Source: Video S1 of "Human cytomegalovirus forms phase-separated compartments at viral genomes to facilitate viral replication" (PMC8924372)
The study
HCMV copies its DNA in the host cell nucleus, in areas called replication compartments that have no membrane. The authors ask how these areas are built, and what the viral UL112-113 proteins, which are essential for viral replication, contribute. They use live imaging of infected and transfected cells, bleaching experiments, drug treatments and purified protein.

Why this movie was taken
It is part of the basic description of UL112-113 during infection. MRC-5 human embryonic lung fibroblasts were infected with a recombinant HCMV (strain TB40/E) in which the fluorescent protein mNeonGreen is fused to the start of UL112-113; the matching figure gives 10 infectious units per cell. The single channel, shown in grey, is mNeonGreen-UL112-113. The yellow outline marks the boundary of one nucleus (as in the matching figure). Single panel, no drug mentioned. The printed clock runs from 4.0 to 60.0 h, presumably hours after infection; frames are probably about 0.5 h apart. No scale bar is visible in the frames seen.

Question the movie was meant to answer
Where is UL112-113 in the nucleus during infection, and do its amount and distribution change over time, and how?

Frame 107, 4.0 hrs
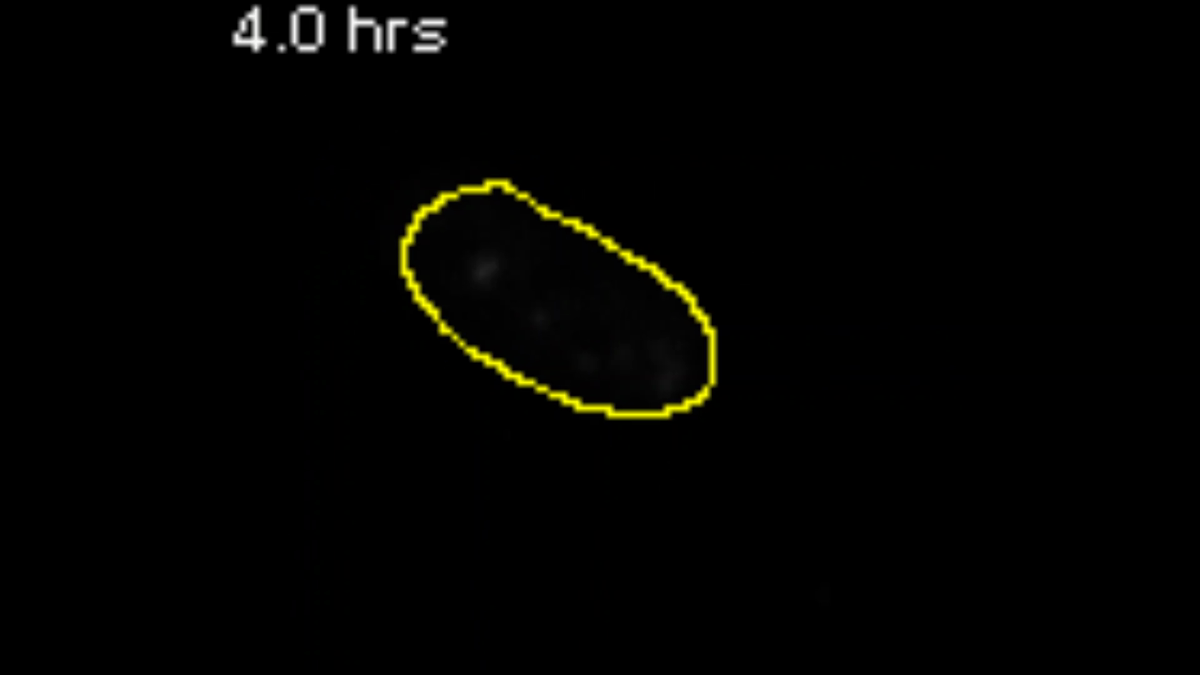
A human lung fibroblast has recently been infected with HCMV, and its nucleus is just beginning to contain detectable UL112-113. In HCMV infection generally, viral genomes enter the nucleus, immediate-early proteins such as IE2 switch on early genes including UL112-113, and viral DNA synthesis follows many hours later, at roughly a day. Alternative splicing yields several UL112-113 phosphoproteins that share their N-terminus, so mNeonGreen fused there should report all of them together. In other work these proteins condense around incoming genomes and draw in the polymerase accessory factor UL44 (PMC9147375). The movie asks where this protein pool gathers, and how it grows and rearranges as infection proceeds.

The clock starts at 3 h with no resolved focus. At 3.5 h the first faint spots appear, so detectable protein and its uneven distribution arrive within about half an hour of each other. By 4 h the protein is still scarce: one weak focus lies toward one end of the nucleus, with a few fainter ones scattered toward the other, and hardly any diffuse nucleoplasmic or cytoplasmic signal. This fits the first early-gene product concentrating at discrete sites, probably near incoming genomes, of which there could be several at 10 infectious units per cell. Without a DNA or PML marker that remains a guess. Viral DNA replication has probably not begun.

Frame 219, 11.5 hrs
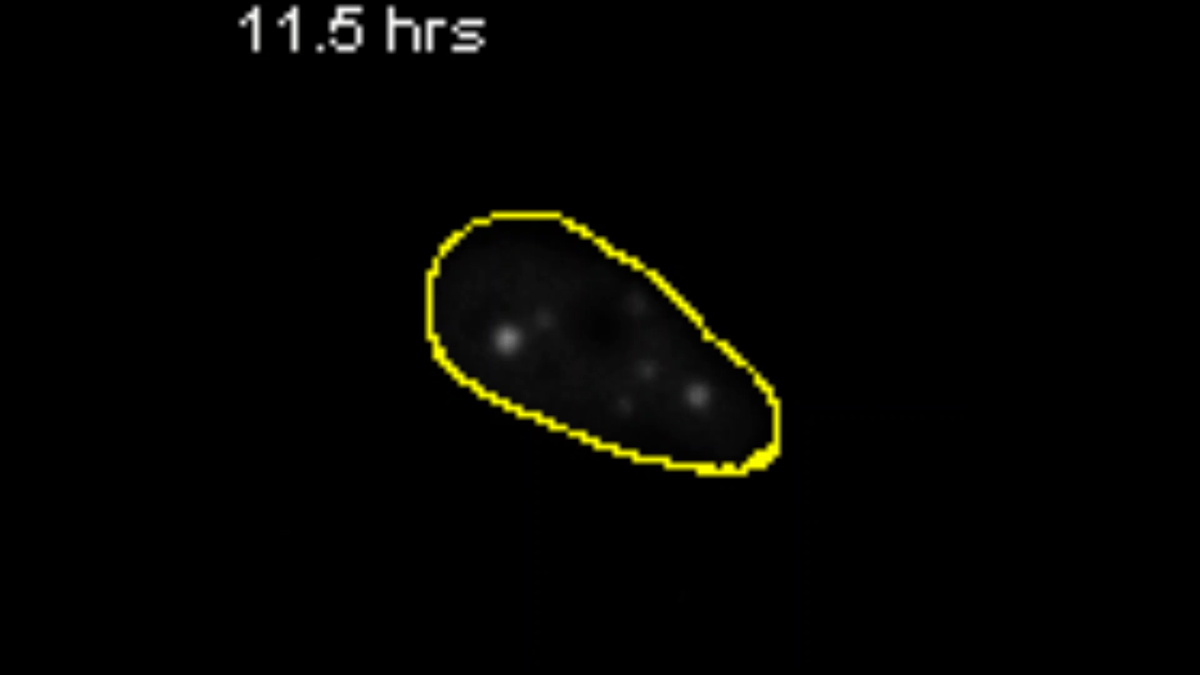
The infected cell is making more UL112-113, and the protein is concentrated at a small, stable set of nuclear sites while most of it fills the nucleoplasm. Nuclear signal rises about fourfold between 4 and 7 h and then levels off. Two foci dominate, with about four weaker ones, and the count stays near six throughout. The 4 h pattern brightens in place by 5 h, making autofluorescence an unlikely explanation for those faint spots.

The nucleoplasmic pool rises along with the foci, leaving a darker region that is probably a nucleolus. The foci are roughly ten times brighter than the pool at their peaks, yet they hold only about a fifth to a quarter of the nuclear signal in this view, because the pool occupies nearly the whole nucleus. Enriched foci coexisting with a dilute pool would fit condensation seeded at fixed sites, but binding to viral genomes or PML-associated scaffolds could look the same. One elongated focus at 5 h is followed by a compact, round one, suggesting rounding or fusion, though neither is resolved. The foci shift as the nucleus bends and tapers, so their movement need not be active transport. They remain small, consistent with a stage before extensive viral DNA synthesis.

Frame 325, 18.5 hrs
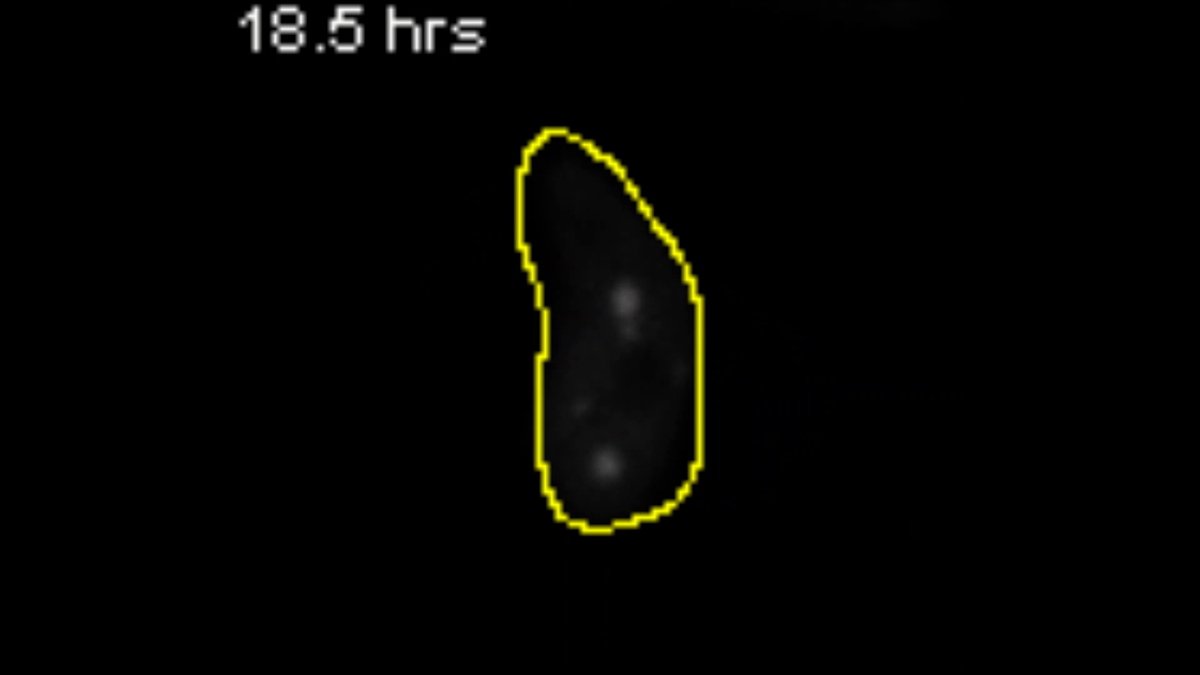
UL112-113 is in a plateau: the infected nucleus keeps its small set of foci, and no large compartment has formed. Nuclear signal does not rise and ends about a sixth lower, so new protein no longer outpaces loss, unless bleaching or focus accounts for the decline. About six foci keep their arrangement around the probable nucleolus until 17 h. The strongest dims until it roughly matches the second at 15.5–17 h, but by 18–18.5 h it has regained its lead in total signal and looks wider. Such a recovery is hard to explain by bleaching alone; a change of focal depth is likely, and the widening may be blur or the first sign of renewed growth.

Between 17 and 18.5 h the nucleus turns by roughly a quarter turn and narrows. The foci and the nucleolus-like gap appear to turn with it, as if held within the chromatin or nuclear interior rather than drifting freely. Cell migration and cytoskeletal forces probably drive this turn. One weak focus is no longer resolved, and another lies almost against the strongest one. Fusion is possible, but tilt or overlap explains this equally well. The persistence of unequal foci suggests that anchoring limits encounters and coalescence, and that substantial viral DNA synthesis has probably not begun.

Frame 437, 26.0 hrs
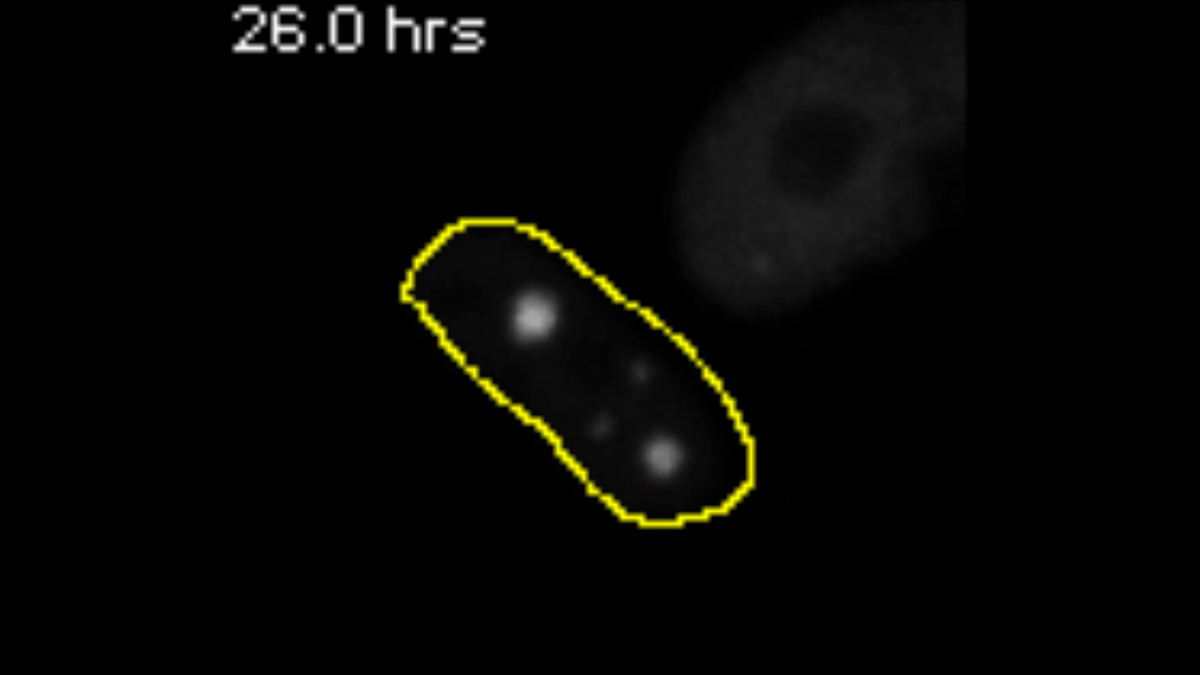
UL112-113 leaves its plateau and builds up in the existing bodies, which enlarge rather than multiply. The two dominant foci brighten gradually, most clearly from about 22 h, and by 26 h both are larger and rounder. Two weak foci persist between them. The nucleoplasmic pool does not rise and if anything thins a little, while the share of nuclear signal held in foci climbs from about a quarter to nearly half, so the added protein goes into established sites. This timing suits the approach or onset of viral DNA synthesis, when new genomes could add binding sites, but continued early-gene expression could also drive the growth.

The nucleus swings back by most of a quarter turn between 20 and 22 h, and its foci again travel with it. The weak focus beside the larger body is no longer separate by 19.5 h, and that body looks elongated, then compact at 21 h. Fusion is plausible, but elongation returns at 22–24.5 h before rounding, so tilt or touching bodies remain possible. The persistent weak foci argue against rapid ripening into one.

A neighbouring nucleus holds more than twice the diffuse protein around a nucleolus-like gap, yet only faint foci. Local seeds or infection stage, beyond total protein level, probably influence focus size, unless its foci lie out of focus.

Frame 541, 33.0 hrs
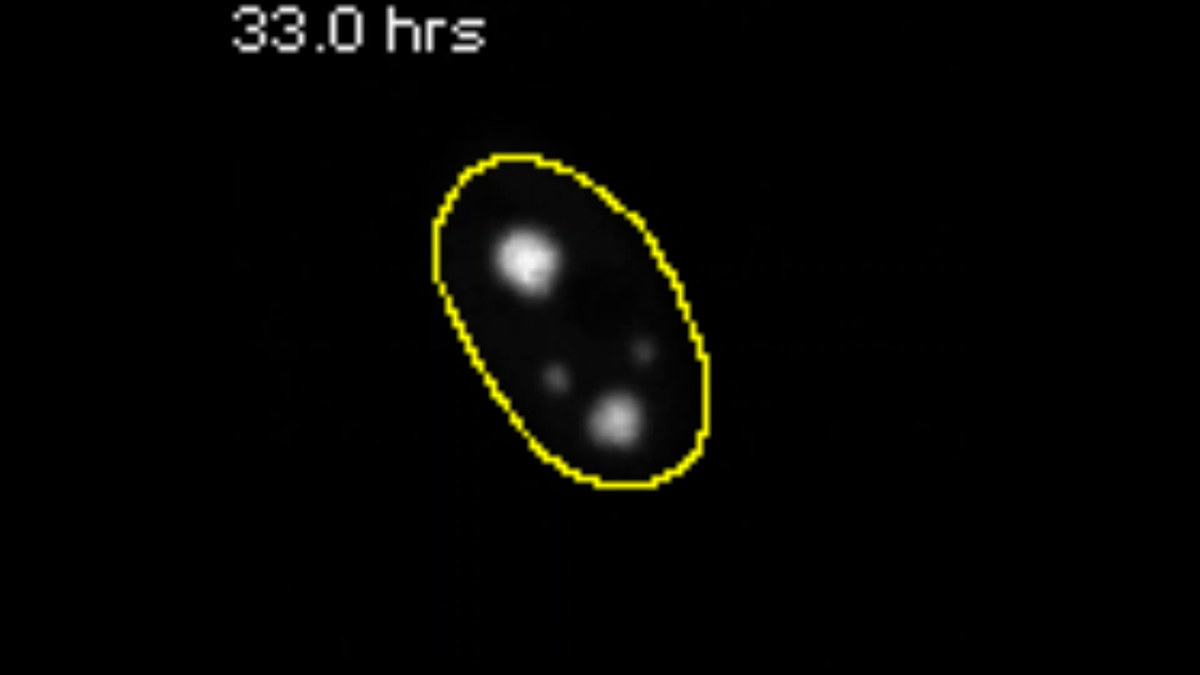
UL112-113 keeps accumulating in the same four bodies, and the two dominant ones are growing into what are probably early replication compartments. Both brighten and widen, the larger by about a third in diameter, which would more than double its volume if it is roughly spherical. Total nuclear signal rises by about 80% and none of the four bodies merges, so this growth comes from added protein rather than coalescence. The weak foci also gain: the brighter of them roughly doubles by 30 h, so they are not being drained into the larger bodies. The nucleoplasmic pool does not rise as the nucleus enlarges somewhat, and by 33 h the bodies hold about two thirds of the signal, as expected if new protein is captured about as fast as it is made.

The two dominant bodies grow by a similar factor, about two and a half times in signal, keeping nearly their starting ratio. Their size difference was therefore largely set earlier, probably by genome number or seed size, though without a DNA marker this is a guess. By 33 h the largest body has a slightly uneven outline, perhaps an early departure from a simple droplet.

The nucleus broadens, and the weak foci move apart with it, supporting their being held in the nuclear interior. The neighbouring nucleus leaves view still mostly diffuse.

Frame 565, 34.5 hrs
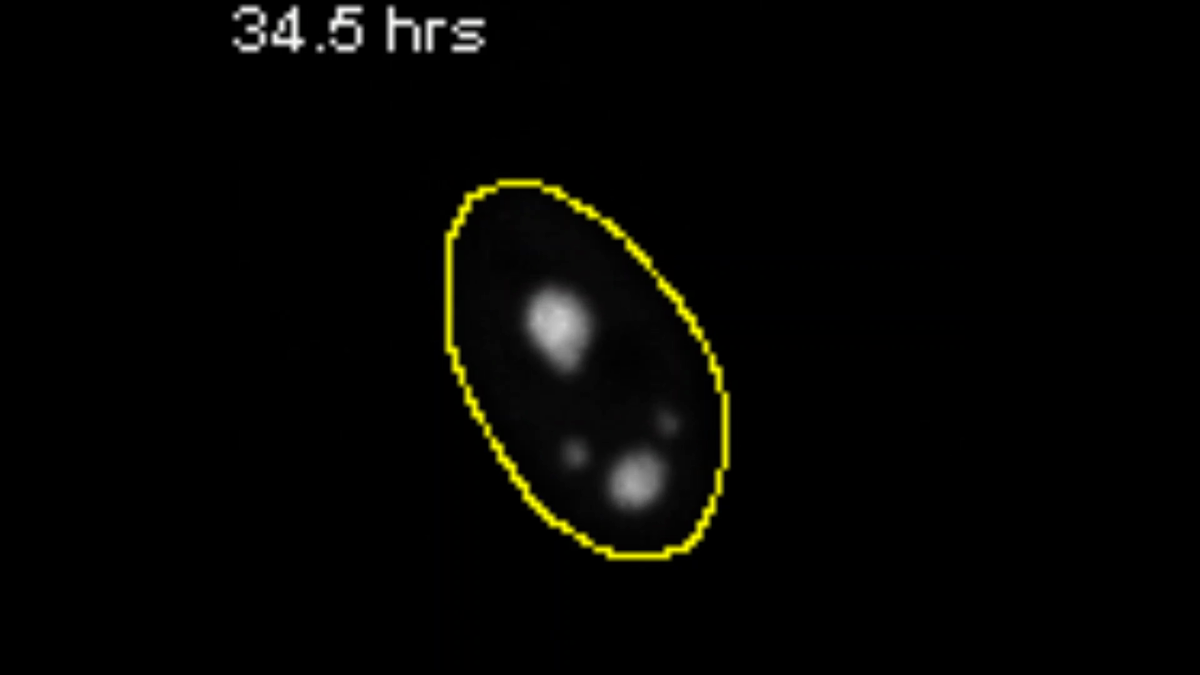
The larger UL112-113 body stops growing as a simple round body and changes shape. The slight irregularity at 33 h becomes a blunt bulge by 34 h and a clear tapered lobe by 34.5 h, pointing toward the middle of the nucleus beside the probable nucleolus. Neither weak focus has joined it, so this is not a visible fusion, though a small body hidden above or below could be emerging.

Early UL112-113 bodies are described in other work as liquid, regaining a round shape after fusion, and as losing it at around 30 h (PMC9147375). A lobe that builds over an hour suggests that something now holds or pushes the body, probably newly made viral DNA or surrounding chromatin and the nucleolus. Its peak signal falls by roughly a sixth while its area rises by about a fifth and its total signal stays level. The same protein is therefore spreading through more space; bleaching alone would have lowered the total.

The smaller large body also widens by about a fifth and dims a little, but it only becomes slightly oval. Both sites are expanding, then, while the departure from roundness is further along in the larger one. The nucleus lengthens, and the diffuse pool remains low.

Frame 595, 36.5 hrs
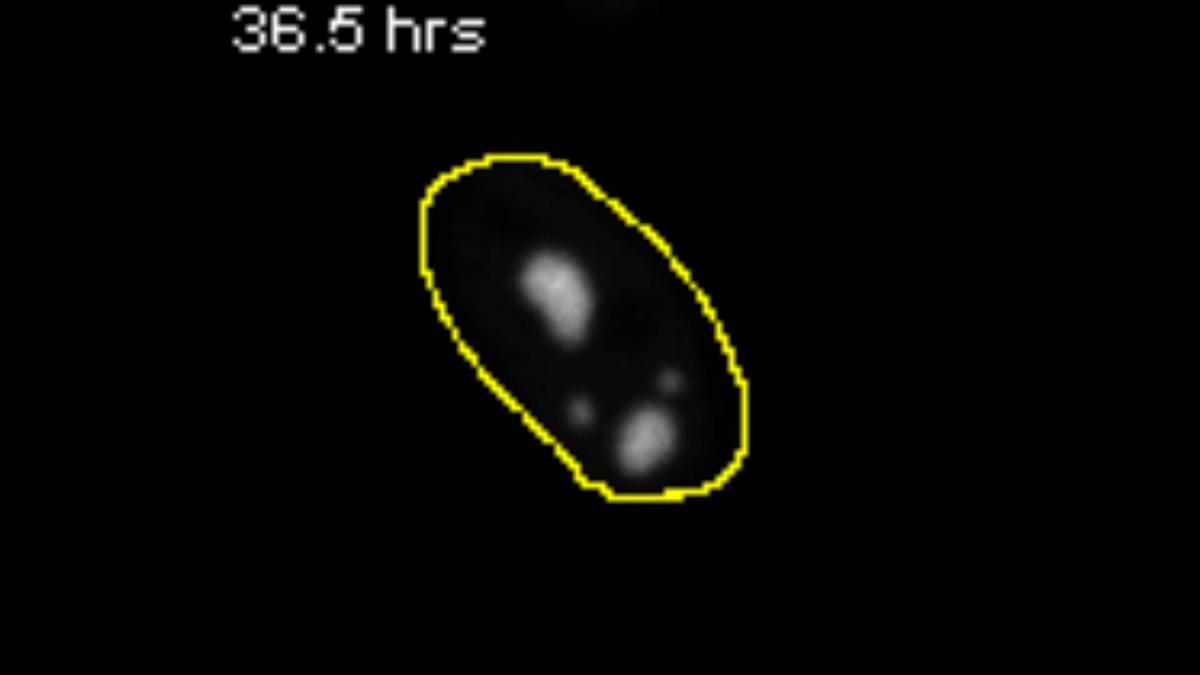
The larger UL112-113 body keeps its non-round shape and extends further, which makes it look like a growing replication compartment rather than a relaxing droplet. Its narrow lobe persists through 35.5 h, then broadens by 36 h into an elongated, slightly bent body beside the probable nucleolus. The inward curve faces away from that gap, so simple wrapping around the nucleolus does not explain it. Uneven viral DNA synthesis or resistance from host chromatin could, but neither is labelled.

The second large body is clearly no longer round by 35 h and is plainly oval by 36.5 h. It gains about a quarter in both area and total signal, whereas the larger body gains area with little added protein. The two sites are therefore filling at different rates, while both depart from a sphere within an hour or so of each other. The nuclear outline fluctuates meanwhile, so some shape change could be squeezing or tilt, but the asymmetry of the larger body lasts throughout.

Both weak foci stay separate and small, so the expansion still comes without visible fusion, and the diffuse pool remains low.

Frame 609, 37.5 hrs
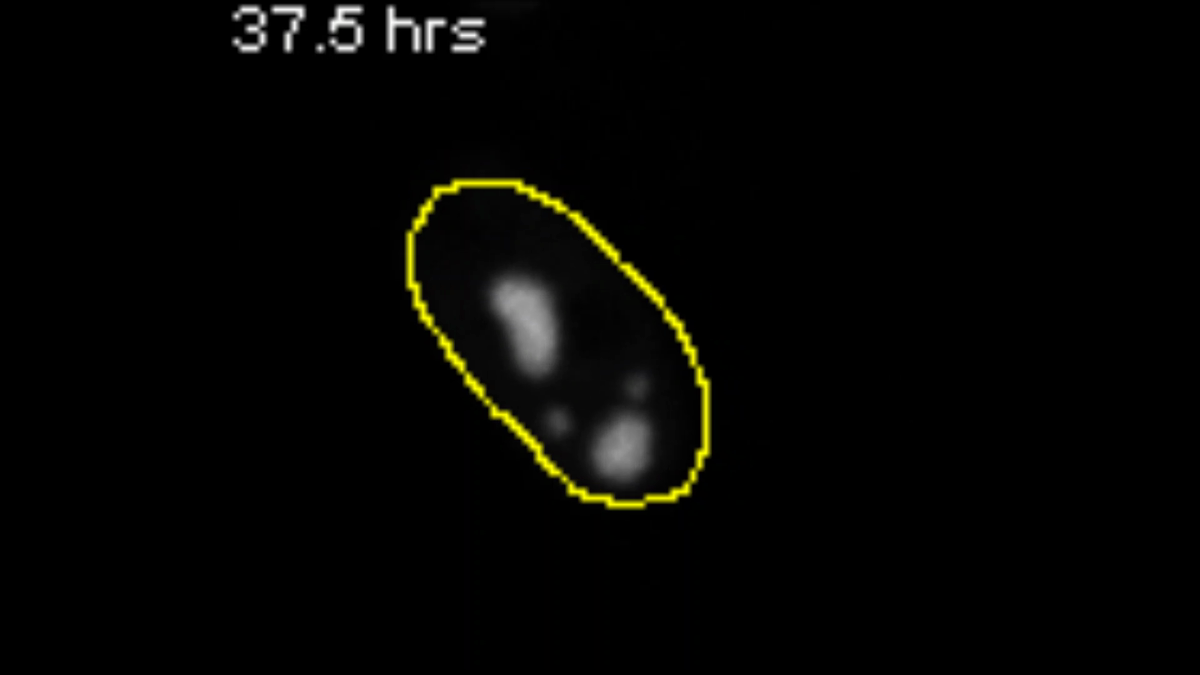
The larger UL112-113 body is still spreading into an elongated compartment, lengthening by roughly a tenth in an hour while its narrow end fills out. The nucleus becomes slightly shorter over the same period, so nuclear stretching does not explain the elongation, though tilt could contribute. The bright patch in the body's thick end fades and the signal evens out along its length, as expected if the protein occupies more space faster than new protein arrives. Growing viral DNA could drive this, but it is unlabelled.

The second body becomes blunter and slightly angular without elongating as much, so the two sites still expand differently. Both weak foci remain separate, even as the larger body's lobe approaches one of them. They dim a little, which might mean they are losing protein to the larger bodies, but the large bodies dim too, so bleaching or a focus change is at least as likely. The diffuse pool stays low.

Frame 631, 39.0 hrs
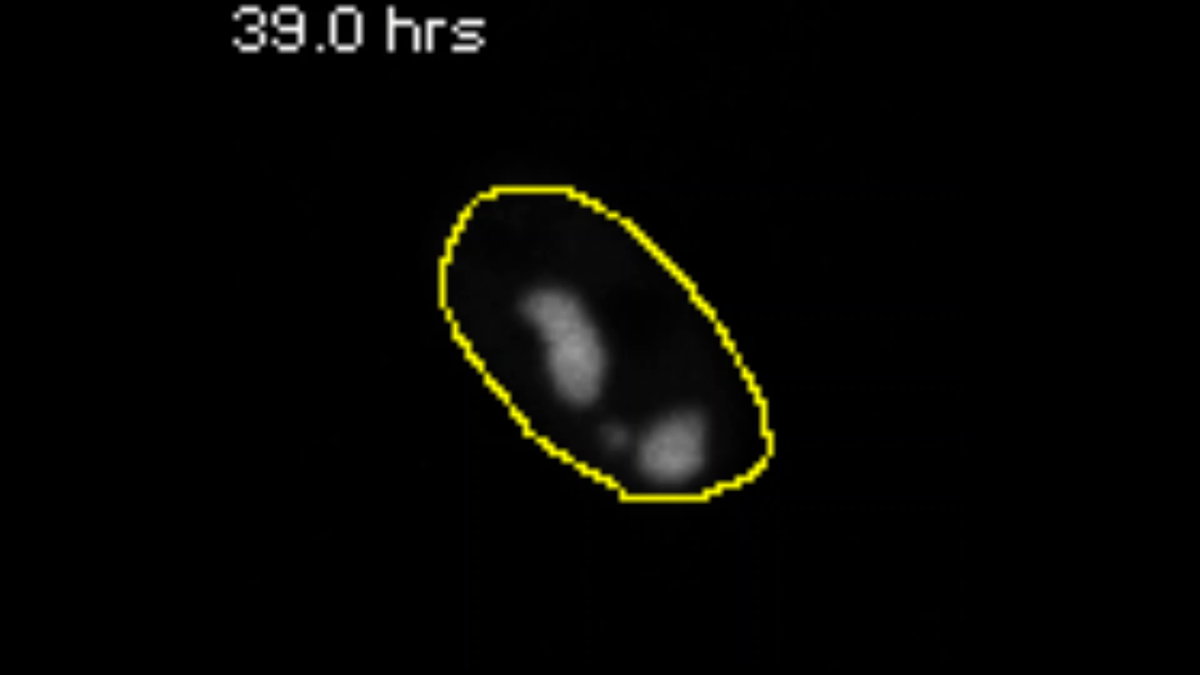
The second large UL112-113 body takes in one of the two weak foci, the first merger in this nucleus that can be followed step by step. The focus is separate at 37.5 h and almost touching at 38 h. By 38.5 h it has become a tapered extension of the body, and by 39 h only a blunt corner marks where it joined. This connected sequence favours fusion over chance overlap, though tilt is not excluded. Fusion fits liquid-like material, but the corner has not rounded off within half an hour, so viral DNA or surrounding chromatin probably restrains relaxation.

The captured focus was small, so it adds little protein, and earlier growth still came mainly without visible fusion. Growth of the body, nuclear deformation or both may have closed the gap.

The larger body lengthens by about a fifth while the nucleus keeps its length, so the extension belongs to the compartment itself. The remaining weak focus stays separate but now lies nearer the second body. Both large bodies look dimmer, yet each holds slightly more total signal than before. They dim because they spread, and bleaching need not be invoked.

